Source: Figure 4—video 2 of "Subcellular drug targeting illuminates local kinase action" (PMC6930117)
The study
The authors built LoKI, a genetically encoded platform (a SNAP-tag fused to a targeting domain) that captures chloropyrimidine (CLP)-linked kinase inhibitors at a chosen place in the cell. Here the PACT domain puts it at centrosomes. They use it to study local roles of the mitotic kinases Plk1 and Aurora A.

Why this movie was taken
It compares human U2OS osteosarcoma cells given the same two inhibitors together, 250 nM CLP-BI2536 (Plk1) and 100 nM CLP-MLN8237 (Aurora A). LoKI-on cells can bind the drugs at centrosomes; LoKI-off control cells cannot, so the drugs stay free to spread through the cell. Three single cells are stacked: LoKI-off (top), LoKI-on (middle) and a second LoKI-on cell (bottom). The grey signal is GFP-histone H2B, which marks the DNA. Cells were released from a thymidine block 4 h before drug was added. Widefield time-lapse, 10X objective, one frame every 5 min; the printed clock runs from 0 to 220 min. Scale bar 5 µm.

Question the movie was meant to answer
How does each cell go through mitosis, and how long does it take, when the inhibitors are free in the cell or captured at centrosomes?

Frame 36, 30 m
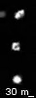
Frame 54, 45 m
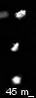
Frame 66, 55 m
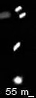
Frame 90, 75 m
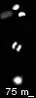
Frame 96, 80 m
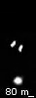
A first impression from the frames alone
Compact arrested chromatin looks too small to be the later plate seen face-on, so the chromosomes were probably reshaped from a ball into a disc. Seen: from about 30 to 90 min the H2B mass is nearly round, roughly 7-8 µm across against the scale bar. The edge-on plate at 180-195 min is roughly 10 µm long and 4 µm thick (by-eye estimates). Geometry: a rigid plate turned to face the viewer must show its full length in some direction, so a 10 µm plate cannot appear as a 7-8 µm round mass by simple rolling. A 7-8 µm ball and a 10 by 10 by 4 µm oblate disc do have similar volumes. Inference: much of the long arrest was probably spent before a full plate existed, with chromosomes packed around an immature, short or poorly separated spindle. This weakens the notes' main alternative, an aligned plate lying face-on, which was judged against a different DMSO cell rather than this cell's own plate. Caveats: the display is saturated, 10X blur widens edges, and a plate could lengthen late or be tilted obliquely.

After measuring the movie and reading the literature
Stalled cell's chromosomes stay clumped, then form plate
In one cell that took about three hours to divide, the chromosomes looked like a small round clump for about 160 minutes and like a flat plate for only the last 25, so much of the delay probably came before the plate formed, though a tilted oval plate cannot be ruled out.

Neither the three-dimensional shape of the chromatin nor the spindle can be seen, so a single 10X projection cannot prove a 'ball' or an immature spindle. What can be checked is size, roundness and brightness in one cell.

The observation holds. In the delayed LoKI-on cell the chromatin is 6.5-7.0 by about 6 µm at 30-95 min, and the later edge-on plate is 8.5-8.7 by 4.1-4.4 µm. It is round in 32 of 32 time points from 10 to 165 min, lengthens within about 15 min and separates at 200 min. Saturation is not the cause: frames with 0-4 clipped pixels give the same size.

The interpretation is only partly supported. The stated geometry assumes a circular plate. Simulated face-on circular plates matched to this cell's GFP and plate length would be too dim, and tilted ones too long, while a filled 7-7.5 µm mass fits fairly well, if slightly small at the lower threshold. An oval plate tilted 30-45 degrees fits about as well; only its need to hold that tilt for about 155 min counts against it. A normal DMSO LoKI-on cell also looked small, round and bright in one frame just before separation, so small and bright does not by itself mean arrested. The cell's filled centre does differ from that frame and from the other LoKI-on cell's hollow ring. I put a prolonged prometaphase mass at about 55%.

Timed from condensed chromatin to an aspect ratio above 1.5, then to anaphase, this cell spends about 165 and 25 min; the other LoKI-on cell 35 and 30; the LoKI-off cell 5 and 40. The DMSO cells become elongated by 15 min and separate at 35-40. Both LoKI-on cells thus have a longer pre-plate stage than the other three cells, but only 1 of 2 has nearly all its delay there, and this cell was chosen by the authors as profoundly delayed.

The paper plots total duration, not stages, for these cells, but shows more abnormal spindles and, in zebrafish, more early-mitotic cells with the centrosomal Plk1 drug. Prolonged prometaphase under MLN8237 in U2OS and the rosette-to-plate sequence are known. What remains is a contrast, in one cell, with HeLa cells in which Plk1 plus Aurora A inhibition delayed mitosis after plate formation. Splitting the authors' 331 LoKI-on and 353 LoKI-off recordings into the two stages would test it.

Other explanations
1. A finished but oval plate (about 9.5 x 7-7.5 x 4 µm), long axis tilted 30-45 degrees towards the viewer: about 20%, raised after simulation. It gives 6.3-7.0 x 5.7-6.3 µm at level 127 with 0-15 clipped pixels, and matches the later plate edge-on. It defeats the first reader's geometry, which holds only for circular plates. Against: needs a held tilt for about 155 min.
2. Face-on prometaphase ring or forming plate, as in the other LoKI-on cell: about 12%. Against: no steady central hole here. The delay would still precede the plate.
3. Finished circular plate seen face-on: about 8%. For: plate flipping is reported under Plk1 inhibition, and the DMSO frame at 35 min shows a normal mass looking small and bright. Against: too bright for its GFP in simulation, although flat-disc simulations also fail to reproduce the clipping of that DMSO frame; circular discs tilted 45-60 degrees are too long, 7.5-8.2 µm.
4. Saturation, blur or focus artefact: about 5%. Against: persists in nearly unclipped frames.

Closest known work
Nearest opened: PMC4496220 (keyword passages). HeLa H2B-GFP; Plk1 plus Aurora A inhibition delays mitosis after the plate forms; under Plk1 inhibition apparent loss of alignment was the plate flipping. Same kinases and marker; differs in cell line, global drugs and the stage of delay. Left as new: one U2OS cell with centrosome-held drugs whose delay seems to precede the plate.
PMC4171625 (opened, keyword passages): U2OS, thymidine release, MLN8237; prolonged prometaphase and disorganised spindles. Same cell type and stage; Aurora A only, global drug.
PMC5832872 (opened, keyword passages): undrugged HeLa rosette, congression, equatorial ring and bi-orientation, and the rosette's likeness to a monopolar circle. Same shape sequence.
PMC7803464 (opened, keyword passages): Plk1 phosphorylation of astrin is dispensable for bulk congression but supports plate maintenance; differs in asking about kinetochores.

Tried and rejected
Threshold width alone: rejected, since simulated face-on circular discs also measure 6.2-7.2 µm, or vanish, at level 127. Brightness alone: weakened by the DMSO 35-min frame with 27 clipped pixels; only domed masses up to 8.4 µm, not flat ones, reproduce its clipping in simulation. That frame may be early anaphase seen end-on. Earlier simulations used 8.4-8.8 µm discs whose edge-on views were too short (7.8-8.2 µm); repeated with 9.4-9.6 µm. Dome versus flat fits: too close. Fits to DMSO edge-on plates: poor thickness, not used. Similar volume as proof of a ball: rejected, one projection cannot give depth. Gravin-KO MEF as a rolling plate, 20-70 min: width 5.6-7.7 px, length 9.2-11.4 px, but clipped and another cell type. Whole-panel sums of a check: include clock text; masked values used. First simulation script crashed part-way; rerun in a check.

